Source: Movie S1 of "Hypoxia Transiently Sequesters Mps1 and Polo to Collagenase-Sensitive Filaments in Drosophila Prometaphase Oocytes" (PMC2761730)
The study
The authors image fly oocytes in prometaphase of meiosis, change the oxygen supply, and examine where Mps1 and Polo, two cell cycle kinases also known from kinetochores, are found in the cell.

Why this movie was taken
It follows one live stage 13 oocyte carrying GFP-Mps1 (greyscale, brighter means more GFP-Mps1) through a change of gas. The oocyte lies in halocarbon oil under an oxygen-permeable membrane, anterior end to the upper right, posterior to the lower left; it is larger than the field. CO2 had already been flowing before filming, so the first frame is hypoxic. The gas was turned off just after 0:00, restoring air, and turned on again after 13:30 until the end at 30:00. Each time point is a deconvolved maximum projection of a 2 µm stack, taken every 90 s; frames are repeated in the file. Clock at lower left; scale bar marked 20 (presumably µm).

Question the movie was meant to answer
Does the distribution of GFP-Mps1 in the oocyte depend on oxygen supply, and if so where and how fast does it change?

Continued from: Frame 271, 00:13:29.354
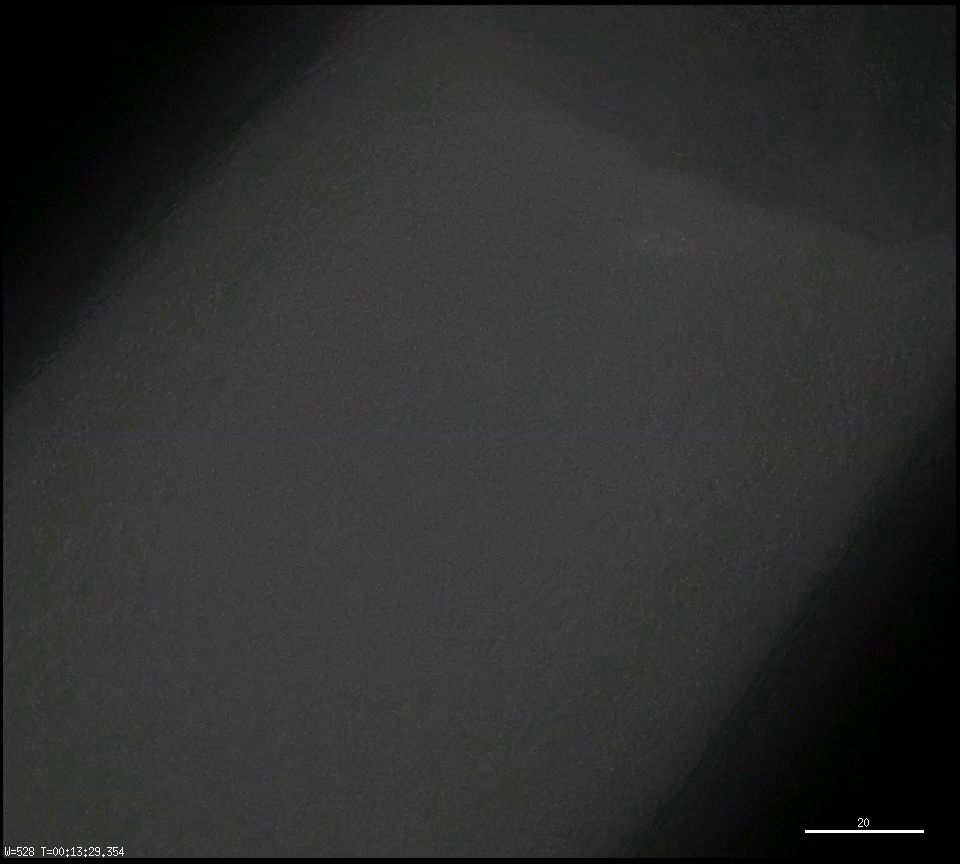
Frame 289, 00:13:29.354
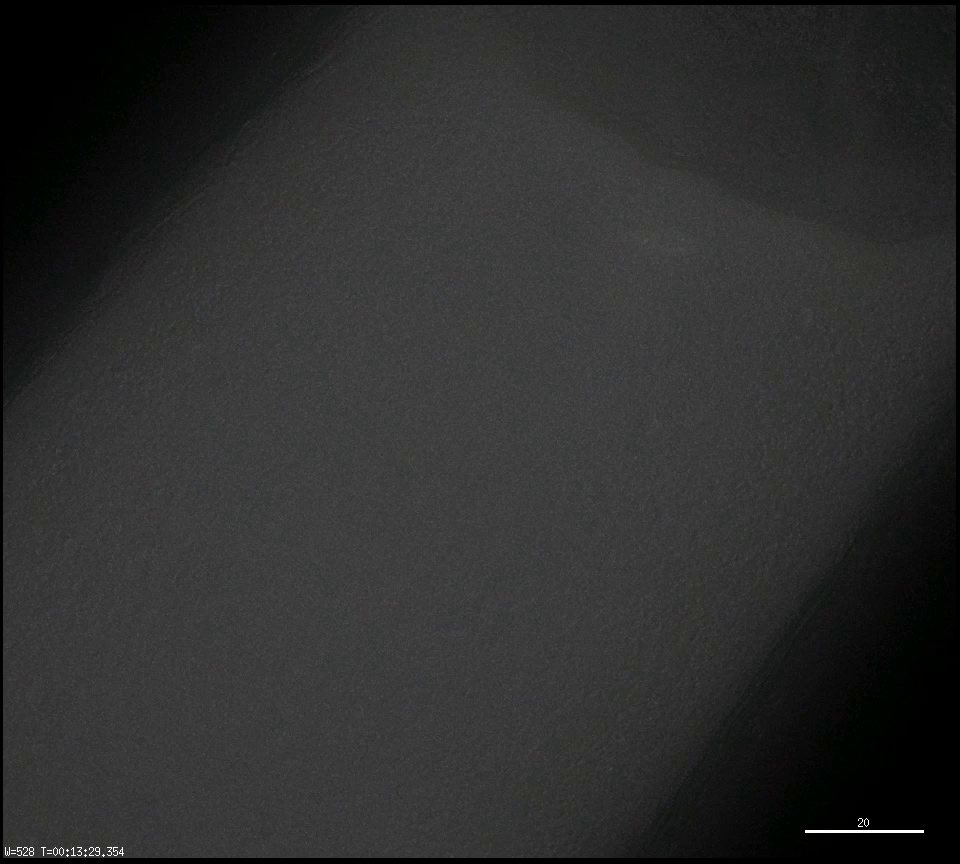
The oocyte is still at 13.5 minutes in air, just before CO2 returns. The clock has not advanced, so this repeated time point adds nothing about whether Mps1 stays dispersed. GFP-Mps1 remains almost uniform across the cytoplasm, with no filament visible.

The weak Mps1 haze near the anterior, probably on the spindle, looks slightly different in texture, but with no biological time elapsed this can only be video compression. The two faint grains within it hold their places through the repeated frames, so they may be real, weak Mps1 sites, although a single sample this close to background cannot prove it.

In air, then, the oocyte keeps most of its visible Mps1 apparently soluble, with at most a slight enrichment at the spindle. If low oxygen drives assembly, the filaments should return from this pool, probably after a lag while oxygen is used up or displaced.

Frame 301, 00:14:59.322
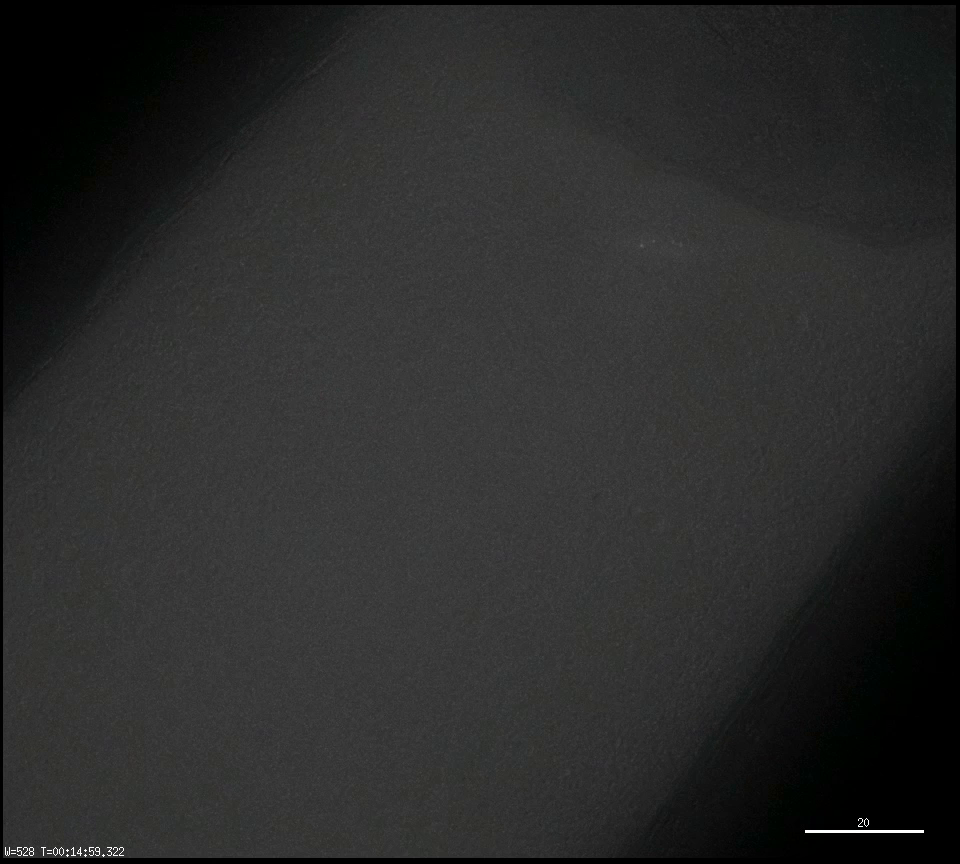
The oocyte begins concentrating Mps1 at its probable spindle within about 90 s of CO2 returning, before any filament has re-formed in the cytoplasm. Roughly four small GFP-Mps1 dots now stand out in a row about 7 µm long within the anterior haze. A small focus shift could sharpen dots that were already there, so the next sample must show them strengthening.

If the dots are real, the spindle region probably captures Mps1 from the soluble pool first because kinetochores, or sites near them, already offer binding places, whereas cytoplasmic filaments may have to assemble anew. The diffuse signal is only slightly dimmer, too small a change to measure depletion of that pool. Falling oxygen or ATP, or acidification by CO2, could be the trigger.

Two of the dots lie within about 1 µm of the two faint grains seen at 13.5 minutes and keep nearly the same spacing. At least those sites probably held a little Mps1 in air and are now gaining more.

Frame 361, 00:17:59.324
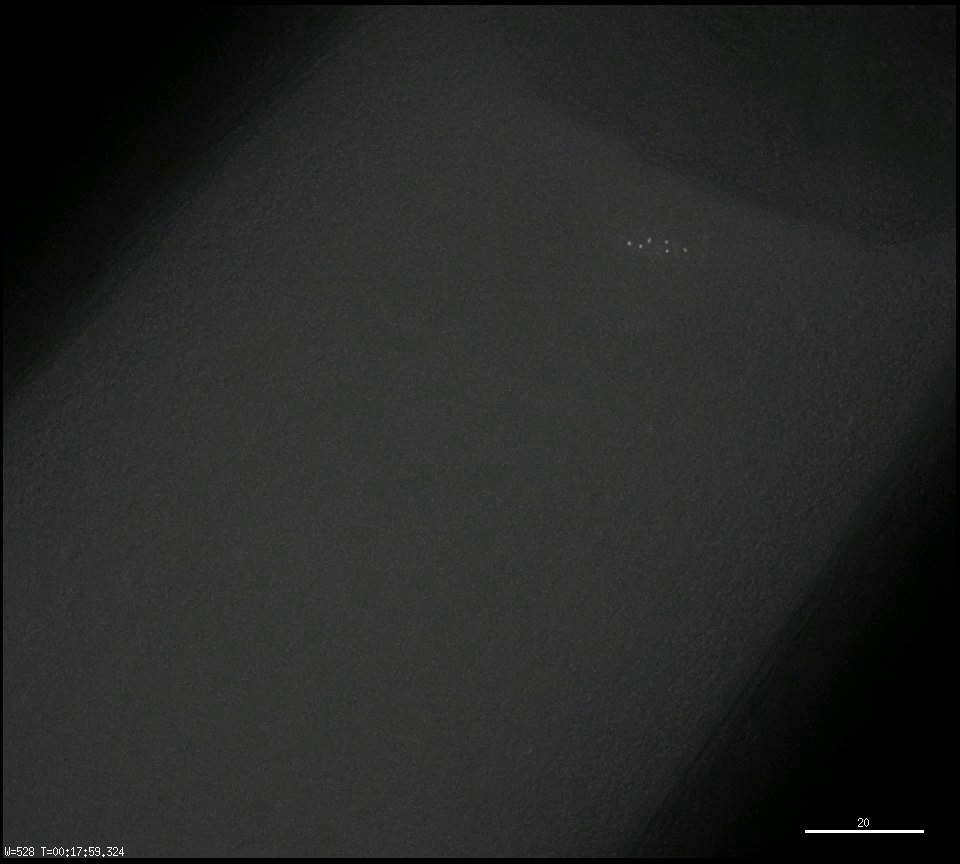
The oocyte is loading Mps1 onto discrete sites in its probable spindle, while its cytoplasm still shows no filaments about 4.5 minutes after CO2 returned. The GFP-Mps1 dots strengthen at both 90 s steps, so the previous step was probably recruitment rather than a focus change. About six now stand out over roughly 9-10 µm, in two loose groups with a gap between them.

A fly oocyte in meiosis I has four chromosome pairs, so up to eight kinetochore units if each sister pair acts as one. The dot number and spacing therefore fit kinetochores of paired homologs facing opposite poles, and Mps1 has been found at kinetochores in later, stage 14 fly oocytes (PMC11809923), although no kinetochore marker confirms it here. In fly embryos, Mps1 is required for the arrest caused by hypoxia (PMC1343549); the oocyte may be using a related response.

The cytoplasmic signal has dropped by about 15% since 13.5 minutes, but tissue outside the oocyte dims by a similar amount, so this is not clear depletion of soluble Mps1; a display change or dimming of GFP by acid would look the same. Most Mps1 probably remains soluble. Filament assembly evidently needs a longer or deeper change, or slow nucleation.

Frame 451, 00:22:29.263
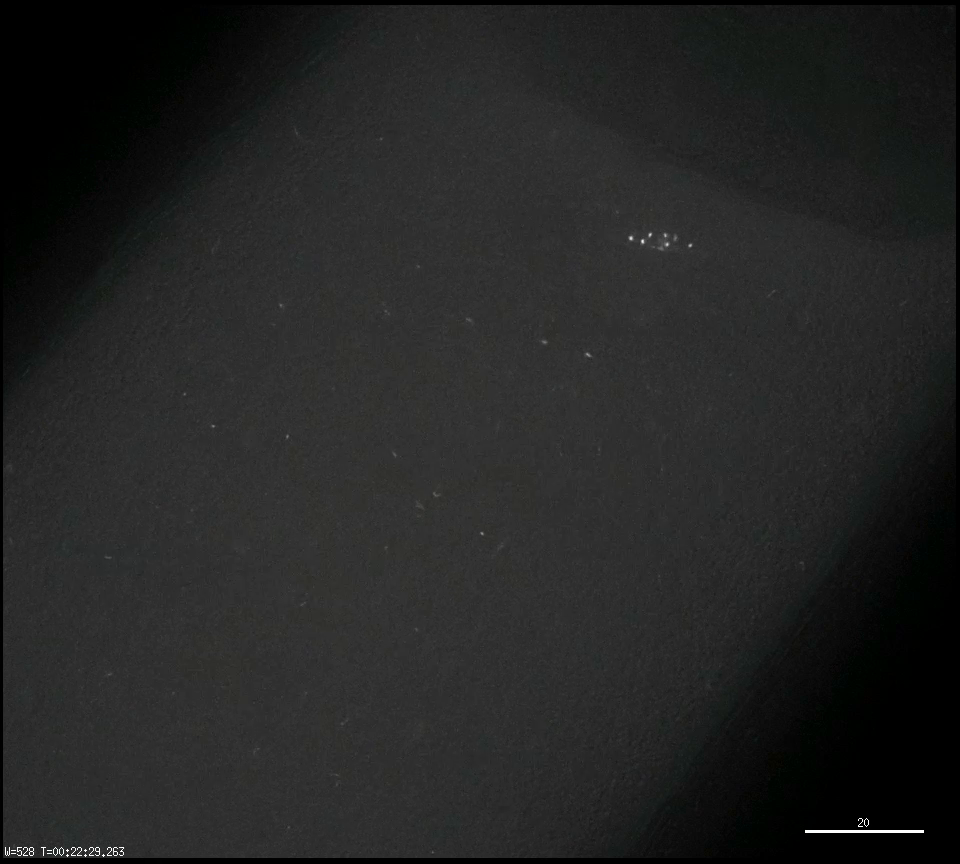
The oocyte is now re-forming Mps1 assemblies in its cytoplasm, which supports low oxygen, or another effect of CO2, as the reversible trigger. None are visible at 19.5 minutes; the first specks appear by 21 minutes, about 7.5 minutes after CO2 returned, and 90 s later dozens of dots and short, curved rods are scattered through the cell. The earliest specks brighten in place. About four in five now lie where a filament lay at 0:00, when chance would give about one in five, so Mps1 seems to return first to sites that outlasted the air period without visible GFP-Mps1. A lasting scaffold or organelle could mark them. The diffuse signal dims by only a few percent as they appear, and it had begun to fall earlier, so depletion of the pool is not yet clear.

The probable spindle started several minutes earlier and keeps loading Mps1: its dots brighten, and fainter ones fill in between them. Pre-existing binding sites there would explain that head start. About nine are now visible, close to the eight kinetochore units expected; the extra, fainter ones may be split kinetochore signals or other spindle sites.

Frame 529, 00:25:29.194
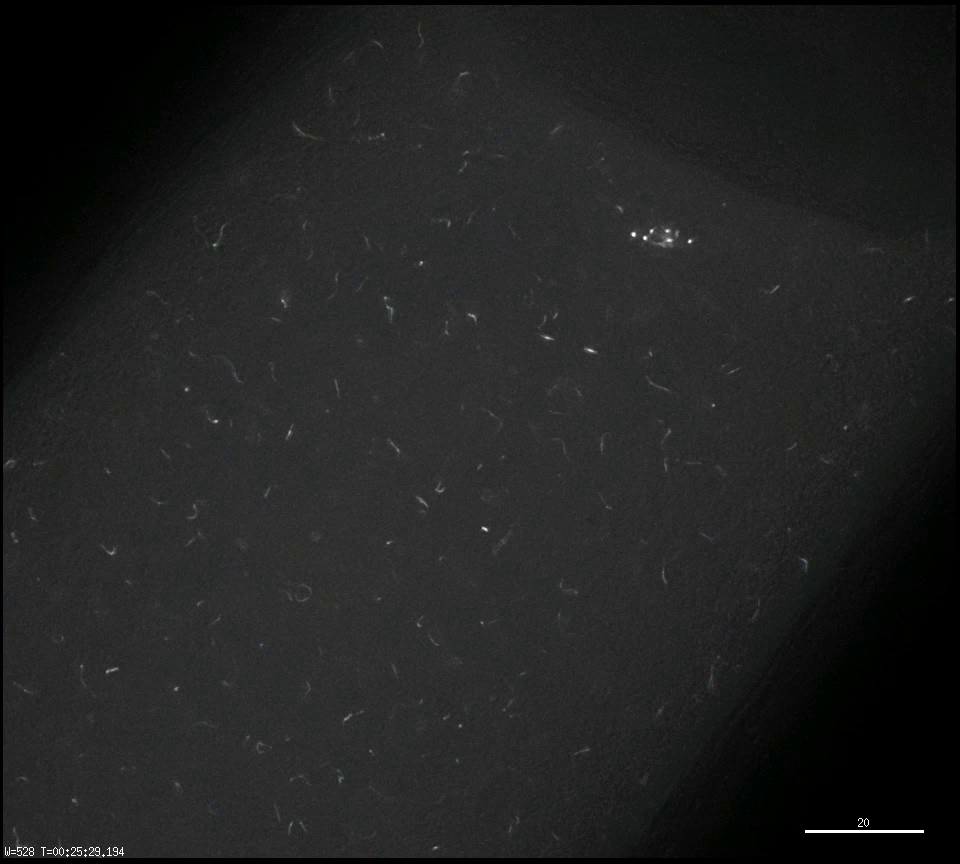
The oocyte is now moving Mps1 from its soluble pool into filaments throughout the cytoplasm, about 12 minutes after CO2 returned. Earlier GFP-Mps1 specks brighten in place, and many lengthen into rods a few micrometres long. Well over a hundred assemblies are visible, so new sites keep appearing while old ones grow, and about two thirds lie on sites that held filaments at 0:00. The diffuse signal falls by about 4% since 22.5 minutes while tissue anterior to the oocyte barely changes, which fits modest depletion.

Several arcs and a ring about 3 µm across first appear faintly along much of their length and then brighten. Growth from point nuclei alone does not explain these. Together with the reuse of old sites, they suggest that some Mps1 coats a lasting, unlabelled scaffold or curved organelle surface, although filaments could also elongate within one 90 s gap.

The probable spindle keeps gaining Mps1, with brighter dots and faint streaks linking the inner ones. Its outermost dots stay nearly 10 µm apart, so nothing here suggests anaphase-like separation.

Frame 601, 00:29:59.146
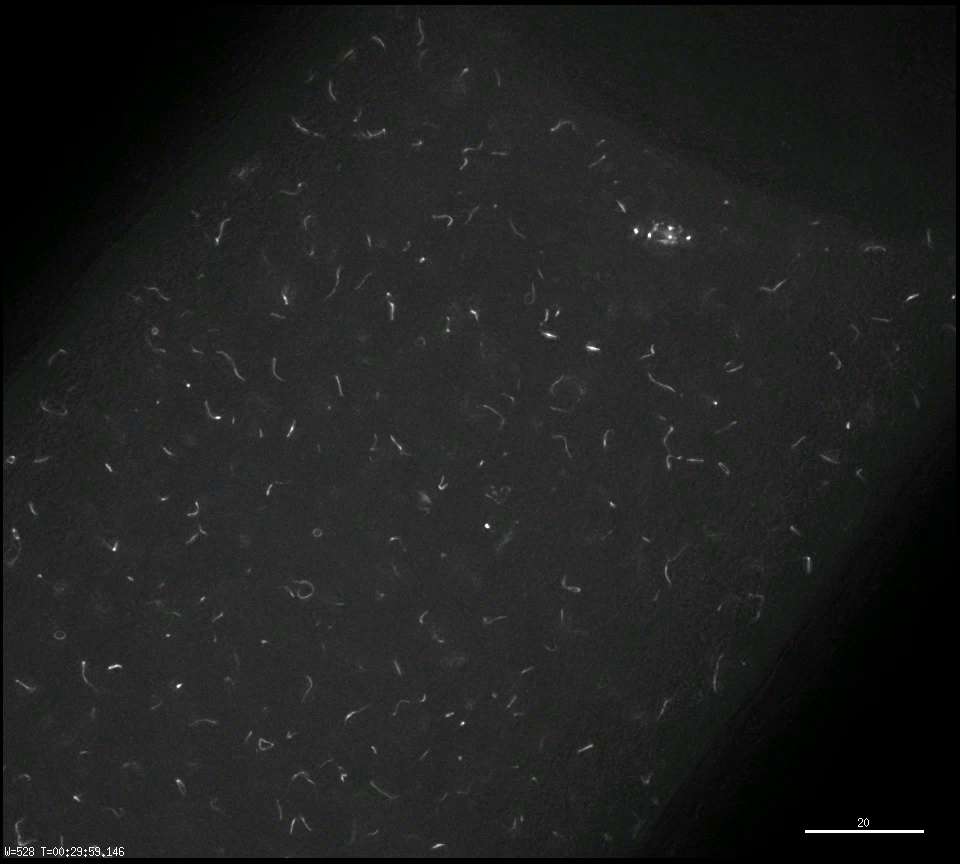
The oocyte has rebuilt a cell-wide population of Mps1 filaments by about 16.5 minutes after CO2 returned, approaching but not yet matching its hypoxic starting state: it has roughly 260 assemblies against more than 400 at 0:00. Existing GFP-Mps1 rods and arcs brighten and fill out in place, faint ones become distinct, and the diffuse signal falls a little further. This fits continued recruitment from the soluble pool, with the last 90 s adding less than the earlier steps.

More than half of the assemblies lie where a filament lay at 0:00, against about 15% expected by chance, and several recover the same rod, hook or ring shape. Filaments therefore largely refill marked sites instead of forming at random. Several small closed rings, and a patchy outline about 5 µm across, strengthen the idea that some Mps1 coats lasting round organelles, though self-closing filaments could look similar.

At the probable spindle, the brightest Mps1 dots change little while filaments catch up, so those sites may be nearly filled, though display saturation could hide a further rise. They are nearly three times brighter than the dots at 0:00. The outer dots move no farther apart, consistent with continued prometaphase.

The same cell has thus lost and regained its assemblies within half an hour. The gas switch controls them reversibly, but this movie cannot separate low oxygen from CO2 acidification.

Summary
This prometaphase oocyte keeps a large Mps1 supply that moves reversibly between a soluble pool, cytoplasmic filaments and sites on the probable spindle. At 0:00, after CO2, GFP-Mps1 lies in hundreds of short filaments and in rows of dots near the anterior. In air, the filaments persist at 1:30, lose about a third of their brightness by 3:00, fade clearly by 4:30 and are nearly gone by 10:30. The spindle dots fade in step with them, leaving a weak haze. Filaments fade in place, so Mps1 probably dissolves along their length. After CO2 returns at 13:30, spindle dots appear by 15:00 and strengthen while the cytoplasm still lacks filaments. Filament precursors appear by 21:00, then multiply and lengthen until 30:00. Most early ones form where filaments lay at 0:00, so the cell seems to keep those sites marked while Mps1 is dispersed. Sites on the spindle bind Mps1 sooner than filament sites, which may need a deeper metabolic change. Recovering or falling ATP, with altered phosphorylation, could be the switch, but this movie does not test it. The diffuse signal rises in air and falls in CO2, but part of that change is shared by tissue outside the oocyte and precedes filament return, so it is a poor measure of the soluble pool.

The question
Yes, GFP-Mps1 distribution follows the gas supply, in two places. In the cytoplasm, filaments (0:00) become a diffuse pool after air returns: dimming shows at 3:00, near-complete loss at 10:30, and no filaments at 13:30. With CO2 back, they re-form from about 21:00 and spread through the cell by 30:00, though fewer than at the start. At the probable spindle, dots weaken to a haze in air and reappear by 15:00, within about 90 s of CO2.

The movie clearly shows reversible redistribution and its timing in one oocyte. It answers the oxygen question only partly, because CO2 also acidifies cells, and no marker identifies the kinetochores.

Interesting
1. Filaments return to old sites. After allowing for drift of the cell, about 80% of the assemblies at 22:30 and 57% at 30:00 lie on filaments seen at 0:00, against 15-18% by chance, and several recover the same shape. Almost no GFP-Mps1 marks those sites at 13:30. A lasting scaffold or organelle surface probably holds the memory. Confidence is high for the reuse of sites and low for what marks them. Repeated gas cycles with deeper stacks and organelle markers would test this.

2. Some assemblies form closed rings, and several appeared along much of their length at once. Mps1 may coat organelles, or filaments may close on themselves. Confidence is high for the rings and low for the cause. Co-imaging yolk, mitochondrial, endoplasmic reticulum and microtubule markers, plus electron microscopy, would help.

3. The probable spindle carries many small dots in rows at 0:00 but fewer dots, nearly three times brighter, around a central cluster at 30:00, while filaments are fewer than at the start. Sites on the spindle might reorganise, or the length of hypoxia might determine which sites fill. Confidence is moderate for the difference and low for its cause, since focus or spindle rotation could contribute. Imaging with kinetochore and chromosome markers during timed nitrogen exposure would test this and remove the CO2 confound.

